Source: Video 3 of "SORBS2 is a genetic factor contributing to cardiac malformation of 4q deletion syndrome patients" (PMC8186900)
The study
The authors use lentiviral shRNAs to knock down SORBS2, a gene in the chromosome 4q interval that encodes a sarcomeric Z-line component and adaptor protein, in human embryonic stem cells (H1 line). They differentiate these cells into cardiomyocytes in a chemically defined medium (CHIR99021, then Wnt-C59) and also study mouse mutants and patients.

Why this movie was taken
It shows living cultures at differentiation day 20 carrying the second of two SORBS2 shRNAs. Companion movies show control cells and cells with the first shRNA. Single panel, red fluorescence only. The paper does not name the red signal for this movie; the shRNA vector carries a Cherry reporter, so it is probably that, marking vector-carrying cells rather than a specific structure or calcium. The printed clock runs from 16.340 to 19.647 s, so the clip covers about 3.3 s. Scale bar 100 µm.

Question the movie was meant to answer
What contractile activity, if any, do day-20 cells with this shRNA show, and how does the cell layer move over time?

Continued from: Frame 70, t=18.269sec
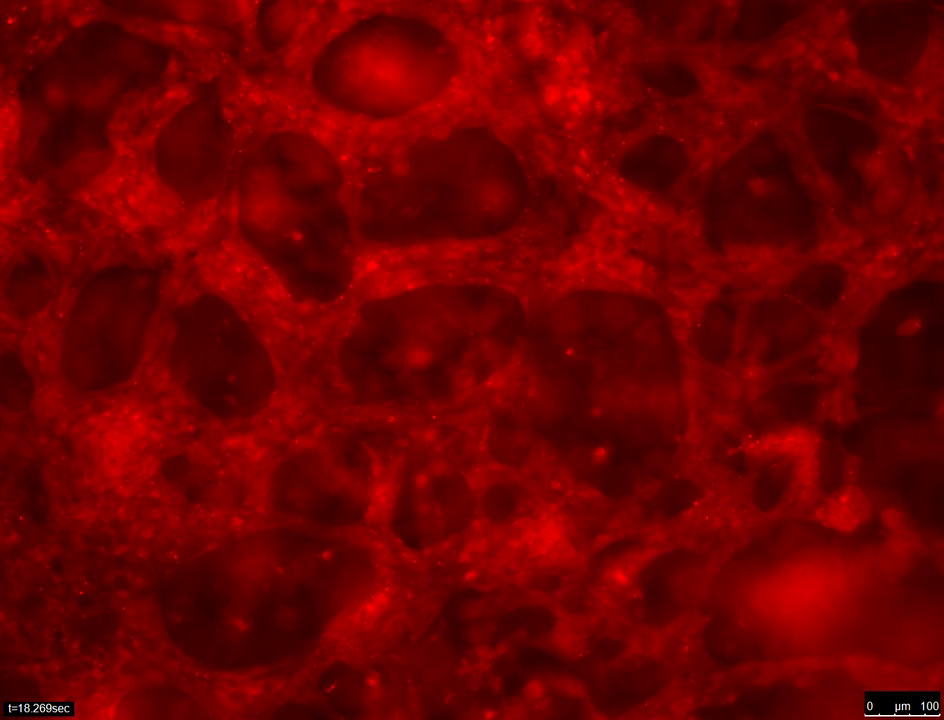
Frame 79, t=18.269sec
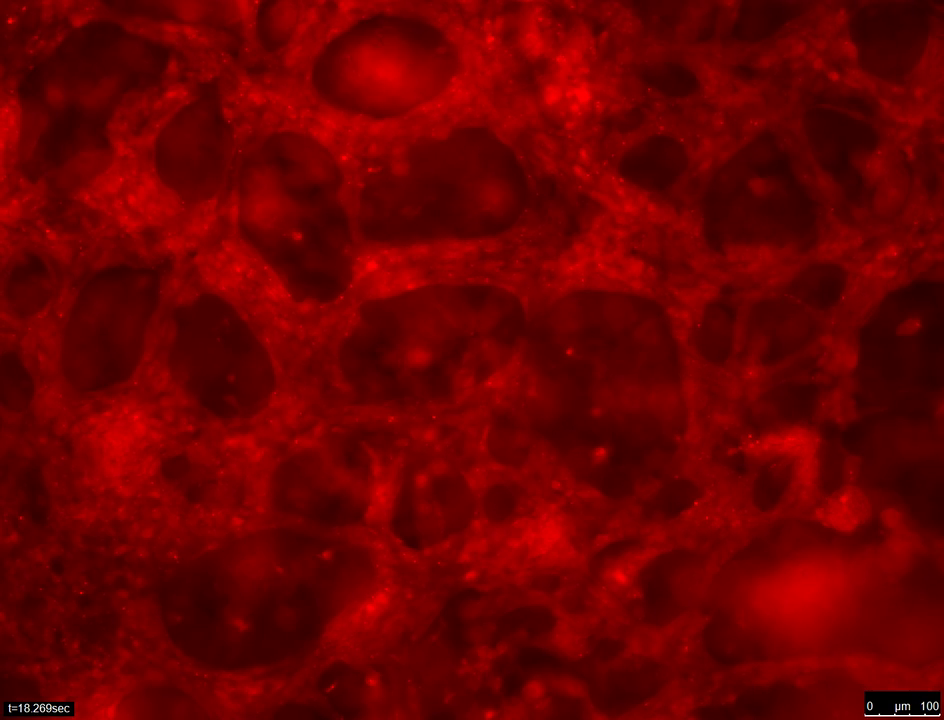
The sheet neither recoils further nor begins a new contraction here: the spots below the bent band, the rounded clump and the space borders keep the positions they had reached. The clock is still at 18.269 s, so this is probably the same captured moment. Relaxation is nearly complete in most strands but not in the half-recoiled border of the large glowing space, which this hold cannot follow.

The beat just seen can be bracketed, however. Shortening began between 17.442 and 17.718 s and most strands had recoiled by 18.269 s, so the twitch probably lasted about 0.3-0.8 s there; the lagging border was still displaced at the end of that window. This is plausible for immature stem-cell-derived cardiomyocytes, but the sampling is too coarse to reveal a modest slowing of contraction or relaxation from SORBS2 loss.

If the rhythm of about 1.65 s is regular, the cells should rest for roughly a second while their membranes drift back toward threshold. The next shortening would then appear near 19.4 s, just before the clip ends, and would test that single-interval estimate.

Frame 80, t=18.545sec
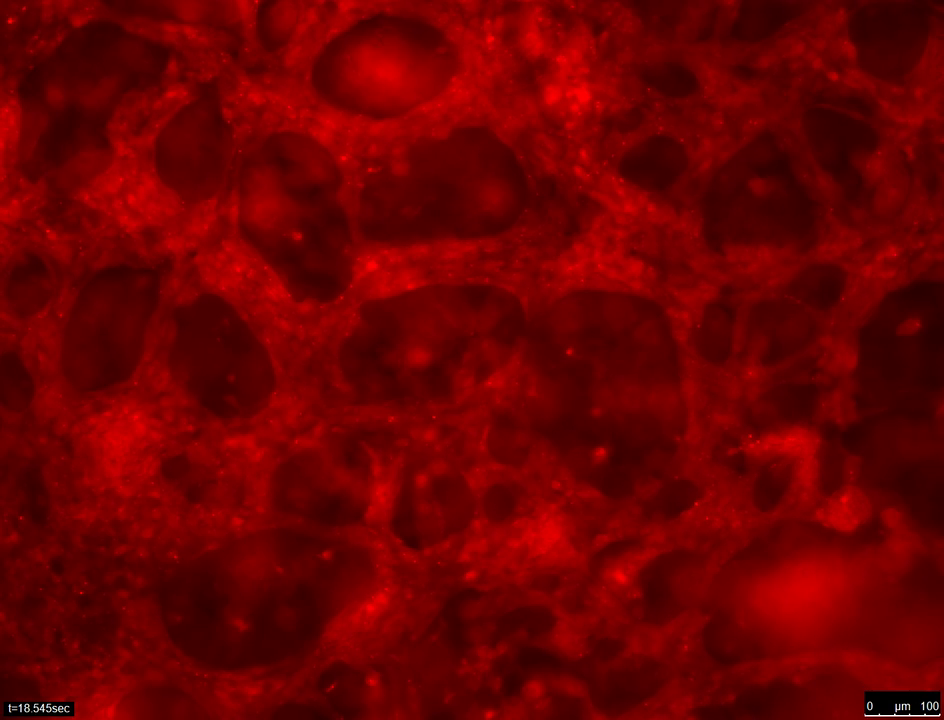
The cardiomyocytes have now finished their visible relaxation and the whole sheet is at rest. The clock advances 0.276 s, a genuine new time point, and the spots below the bent band, the small space beneath it and the borders of the left-hand spaces move by no more than about a micrometre. The far border of the large glowing space moves about 5 µm as it completes its recoil.

Relaxation therefore ended between 17.994 and 18.269 s in most strands, but only between 18.269 and 18.545 s in this one. The delay is local, so it more likely reflects a loosely held, heavily stretched strand or later-relaxing cells there than slow calcium removal throughout the sheet, although calcium itself is not reported. A grossly prolonged relaxation is unlikely; milder slowing would escape this sampling.

Recoil in most strands, then late settling of this border, repeats what followed the first shift, further supporting that shift as the end of an earlier beat. The cells are probably depolarizing slowly toward threshold now, without shortening.

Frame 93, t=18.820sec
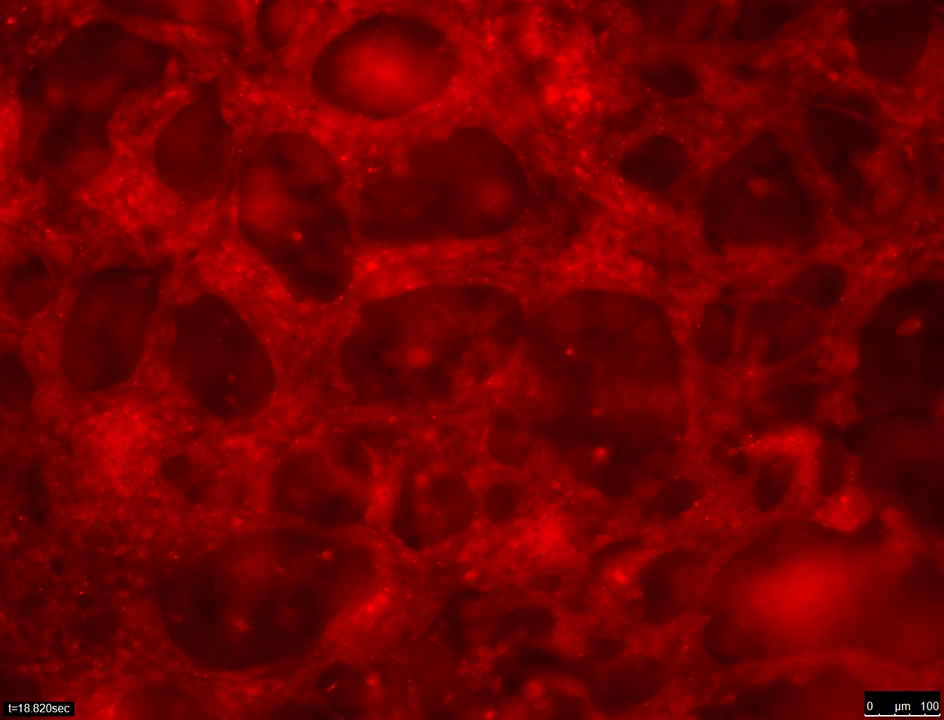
The cardiomyocytes are still resting between beats, and the pause is real. The clock advances 0.275 s, yet the spots below the bent band, the rounded clump beside them, the wall of the large central space and the left-hand spaces all hold position. Most of the sheet has been mechanically quiet for about 0.55 s since its recoil, and the late-settling border of the glowing space for about half that. Strands have come back to the resting positions they held before the beat, so the contraction left no lasting rearrangement.

There is no sign of an early extra beat or local twitching in any part of the meshwork, although a very brief or weak one could fall between images. That fits one coupled rhythm better than several patches beating out of step. The first pause lasted at least 0.83 s in most strands, so continued stillness is expected here and does not suggest that activation has failed.

If the interval of about 1.65 s repeats, shortening should begin between about 19.1 and 19.4 s, probably first visible on the left.

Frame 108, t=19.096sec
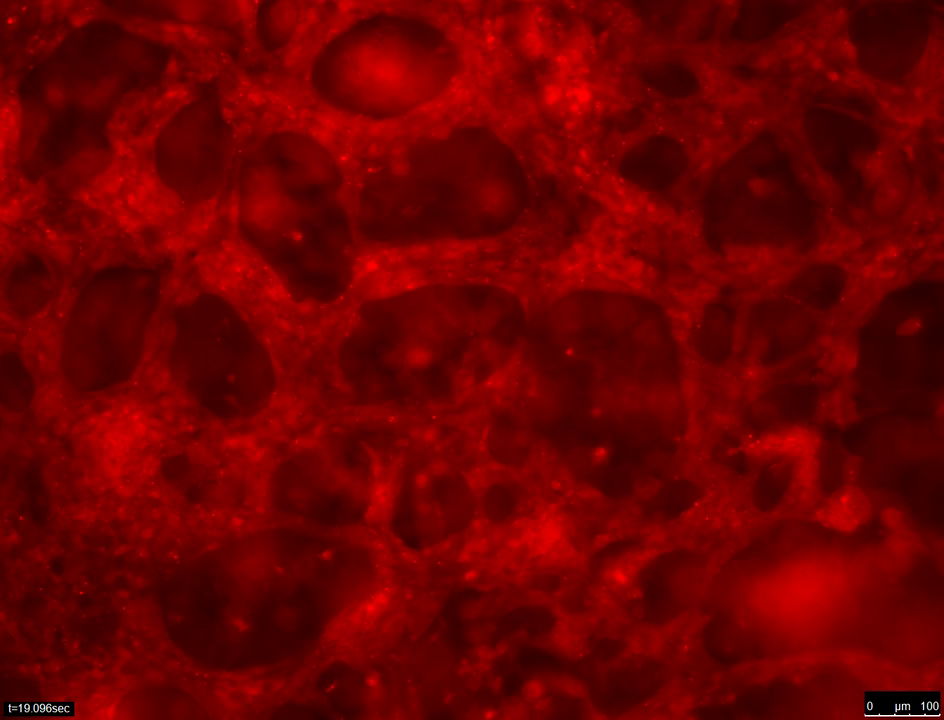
The cardiomyocytes are still resting between beats. The clock advances another 0.276 s to a new time point, yet the strands around the large central space, the spots below the bent band and the left-hand spaces, which drew in first last time, all hold position. Most of the sheet has now been mechanically quiet for about 0.83 s since its recoil, as long as the observed pause before the last beat.

This stillness does not contradict the estimated rhythm. Shortening last began between 17.442 and 17.718 s, so a 1.65 s cycle would put the next onset between about 19.10 and 19.37 s. The cells may already be close to threshold, or even just excited, because shortening lags depolarization while calcium rises and myosin engages actin; this probable Cherry signal would show neither step. Inward movement of the left-hand spaces at the next time point would support regular pacing, whereas continued rest would mean a longer or irregular cycle, not necessarily failed activation.

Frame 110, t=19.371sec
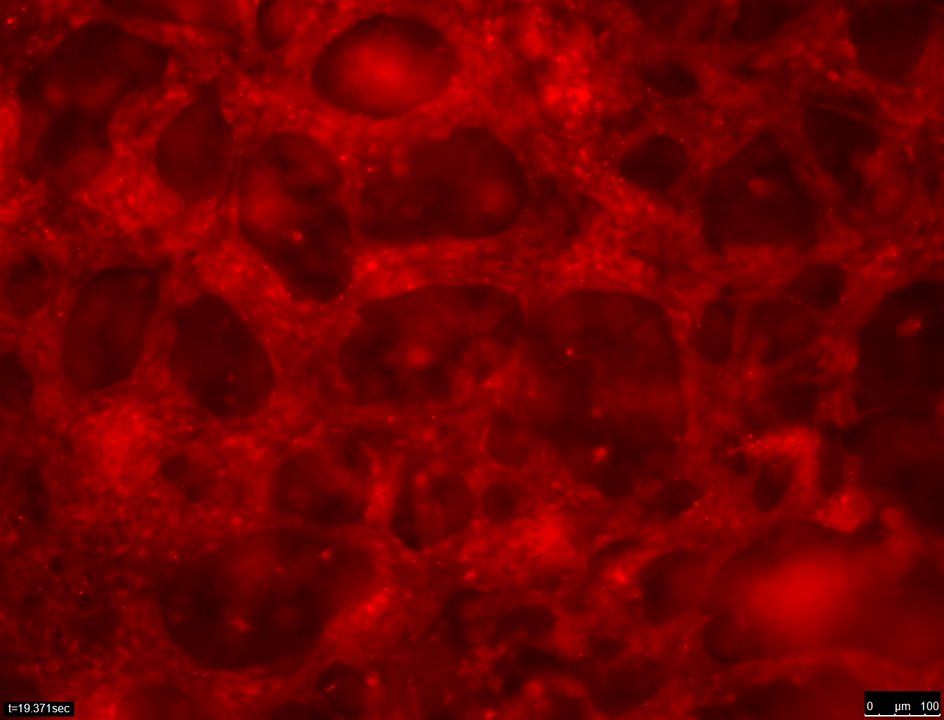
Cardiomyocytes in or near the left half of the meshwork are probably beginning another contraction, on the schedule the previous cycle predicted. As the clock advances 0.275 s, strands bordering the small space at the left edge and the paired left spaces shift by only about 1-1.5 µm, the small space narrows slightly, and the lower border of the space near the top starts to move inward. The spots below the bent band and the right wall of the large central space still hold position.

This onset falls 1.4-1.9 s after the last one, in line with the earlier estimate of about 1.65 s, or roughly 36 beats per minute. It is now supported by both recoil and onset timing, though still from very few beats. The left-hand shift is smaller than at the previous onset, probably because this image caught the beat slightly earlier; the cycle would then be a little longer than six imaging intervals.

The same left-first pattern favours a repeatable coupled beat over unrelated patches. Excitation may arrive from the left, or the left-hand cells may simply shorten sooner; because the cycle is close to six imaging intervals, both beats were probably sampled at a similar phase. Right-hand shortening at the next time point would strengthen the shared-beat reading.

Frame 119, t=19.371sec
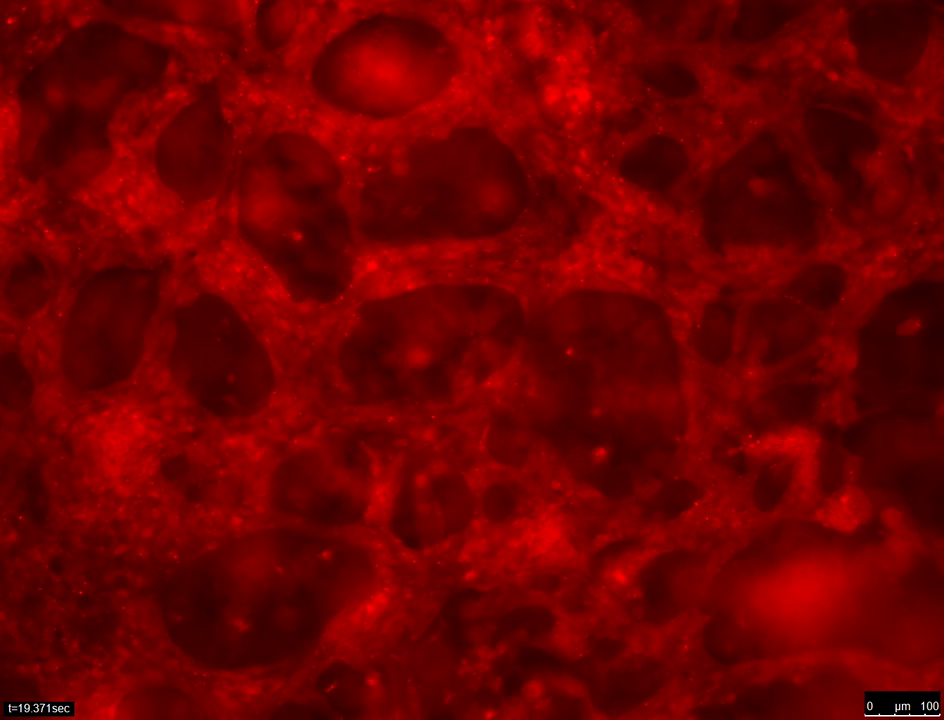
The sheet neither shortens further nor recoils here: the left-hand spaces stay slightly drawn in, and the right-hand strands and spots below the bent band hold position. The clock is still at 19.371 s, so this is probably the same captured moment, and it cannot show whether the new contraction is spreading.

The left-first pattern deserves some caution. At conduction speeds typical of stem-cell-derived cardiomyocyte sheets, excitation would cross this field within tens of milliseconds, so catching the left moving and the right still would need lucky timing, although once caught, the near six-image cycle would repeat it. Alternatively, conduction through these strands may be slow, or the right-hand strands may hold fewer or later-shortening cardiomyocytes. None of these can be tied to SORBS2 loss from this movie. If the last beat repeats, the right-hand strands should draw together by the clip's final time point, 19.647 s.

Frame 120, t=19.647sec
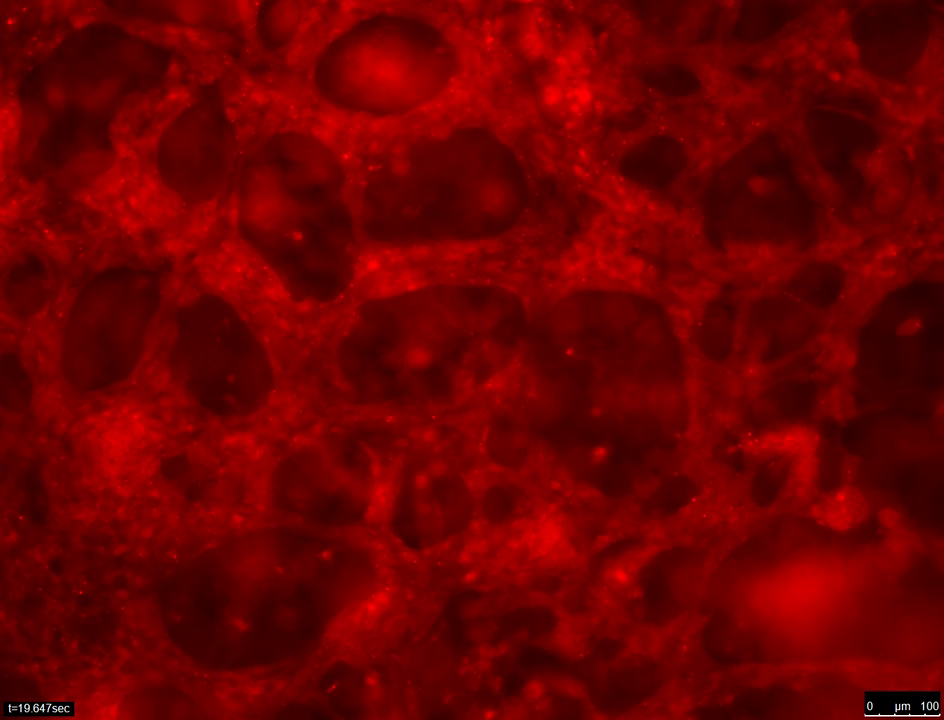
Cardiomyocytes across the meshwork are probably shortening now, with the largest movement on the right, as the last beat predicted. As the clock advances 0.276 s, the spots and small space below the bent band and the rounded clump beside them move about 5-6 µm up and to the left, while the right wall of the large central space moves up and to the right. Upper-left strands move further too, by about 3 µm. The space near the top narrows again, and the large glowing space is pulled open as its far border moves about 10 µm or more away. Spots inside the central space stay almost still.

Movement starting on the left and then involving both sides has now happened twice, one image apart each time. This strengthens the case for one repeating, coupled beat, although sampling at a similar phase could make a delay of tens of milliseconds look larger.

The clip holds the probable end of one beat, one full beat and the start of another, at roughly 36 per minute. These knockdown cells therefore very probably still contract rhythmically. Whether SORBS2 loss weakened them, or left fewer cardiomyocytes, requires the control movies and other measurements.

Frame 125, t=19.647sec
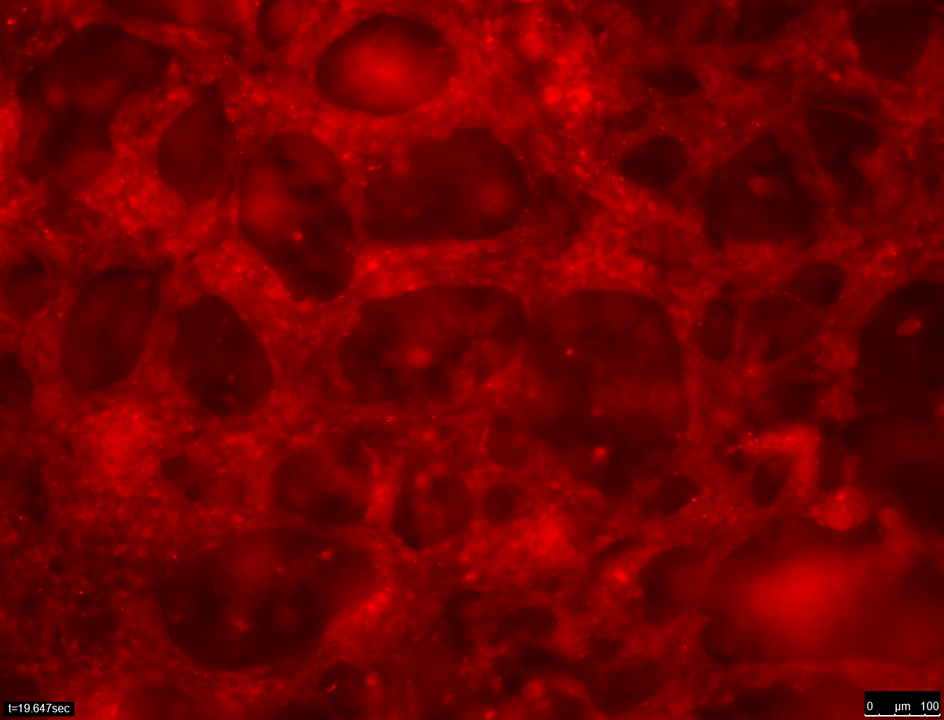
The sheet neither shortens further nor recoils here: the right-hand strands stay drawn together, and the spots below the bent band and the narrowed space near the top hold position. The clock is still at 19.647 s, the last time point, so this is probably the same captured moment. It does not show held tension, and the recoil that would complete this second beat is never seen.

Continued beating would mean that enough cardiomyocytes formed, with working excitation, calcium release and sarcomeres, to move the meshwork. It would not show that SORBS2 is dispensable. Knockdown by shRNA is usually partial, a minority of well-preserved cells could pull passive neighbours along, and the few-micrometre shifts measure tissue displacement rather than force. A fair comparison would need the fraction of cells that became cardiomyocytes, their remaining SORBS2, and their force or calcium signals, set against control cultures.

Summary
The day-20 sheet is a continuous meshwork of cells around rounded spaces, and it behaves like an elastic tissue driven by beating cardiomyocytes. Probably, excitation spreads through gap junctions, calcium rises, myosin shortens sarcomeres, and strands recoil when calcium is cleared. Only tissue movement is visible; calcium and sarcomeres are not. Between 16.340 and 16.616 s strands on both sides shifted by a few micrometres, most on the right, probably the end of a relaxation. One lagging strand, the far border of the large glowing space, settled by 16.891 s, and the sheet rested until 17.442 s. At 17.718 s strands in the left half moved 1-2 µm, and by 17.994 s the whole meshwork had shortened, with displacements of about 2-6 µm in most strands and about 10 µm or more at that far border. The space near the top narrowed while the glowing space was pulled open. Most strands recoiled by 18.269 s, the lagging border by 18.545 s, and the sheet stayed quiet through 19.096 s. The sequence began again on the left at 19.371 s and involved both sides at 19.647 s. Spots inside the large central space stayed still, arguing against whole-dish drift. The cycle is about 1.65 s, roughly 36 beats per minute.

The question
Cells with this shRNA very probably still contract rhythmically, shifting the layer by a few micrometres and returning it to rest. The strands and spaces at 16.340, 17.994 and 19.647 s nearly match one another, as do the resting images at 16.891 and 18.820 s; this alternation is the main evidence. The companion control field moves far more, by about 20 µm between its extremes, and its motion repeats about every 0.9 s. The field with the first shRNA moves by about 2 µm, repeating about every 1.1 s. Both knockdown fields therefore move much less than the control field, which fits weaker contraction or fewer contracting cells. This is one field each, only one whole beat was captured here, images are 0.275 s apart, and displacement is not force. In engineered human heart tissue, SORBS2 knockdown lowered contraction force and the share of tissues that beat (PMC12054630), but this movie cannot separate weaker cardiomyocytes from fewer of them.

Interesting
1. Movement began on the left one image before the right joined, in both beats. This could reflect conduction from the left or later-shortening cells on the right, but repeated sampling at one phase could exaggerate a short delay. In other stem-cell-derived sheets, excitation crossed in one direction yet contraction started at several sites (PMC7511828), so motion order need not map conduction. Confidence is high in the order, low in the cause; fast voltage or calcium imaging would test it, alongside controls.

2. Displacement was uneven: strands below the bent band moved several micrometres, the far border of the glowing space moved most and relaxed last, and spots within the large central space barely moved. Contractile cells may be patchy and stretch passive neighbours, or some cells may be held more firmly by the substrate. Confidence is high in the unevenness, low in the cause. Staining this same field for cardiac troponin T and SORBS2, then mapping traction forces, would separate these.

3. Rounded spaces persisted through both contractions. The field with the first shRNA shows similar spaces, whereas the control field shows none. Knockdown may leave a sheet that fills in less completely, or the spaces may be fluid-filled domes, areas of cell loss, or simply differences between fields. Confidence is low; confocal depth imaging, and counting spaces over many control and knockdown fields, would test this.

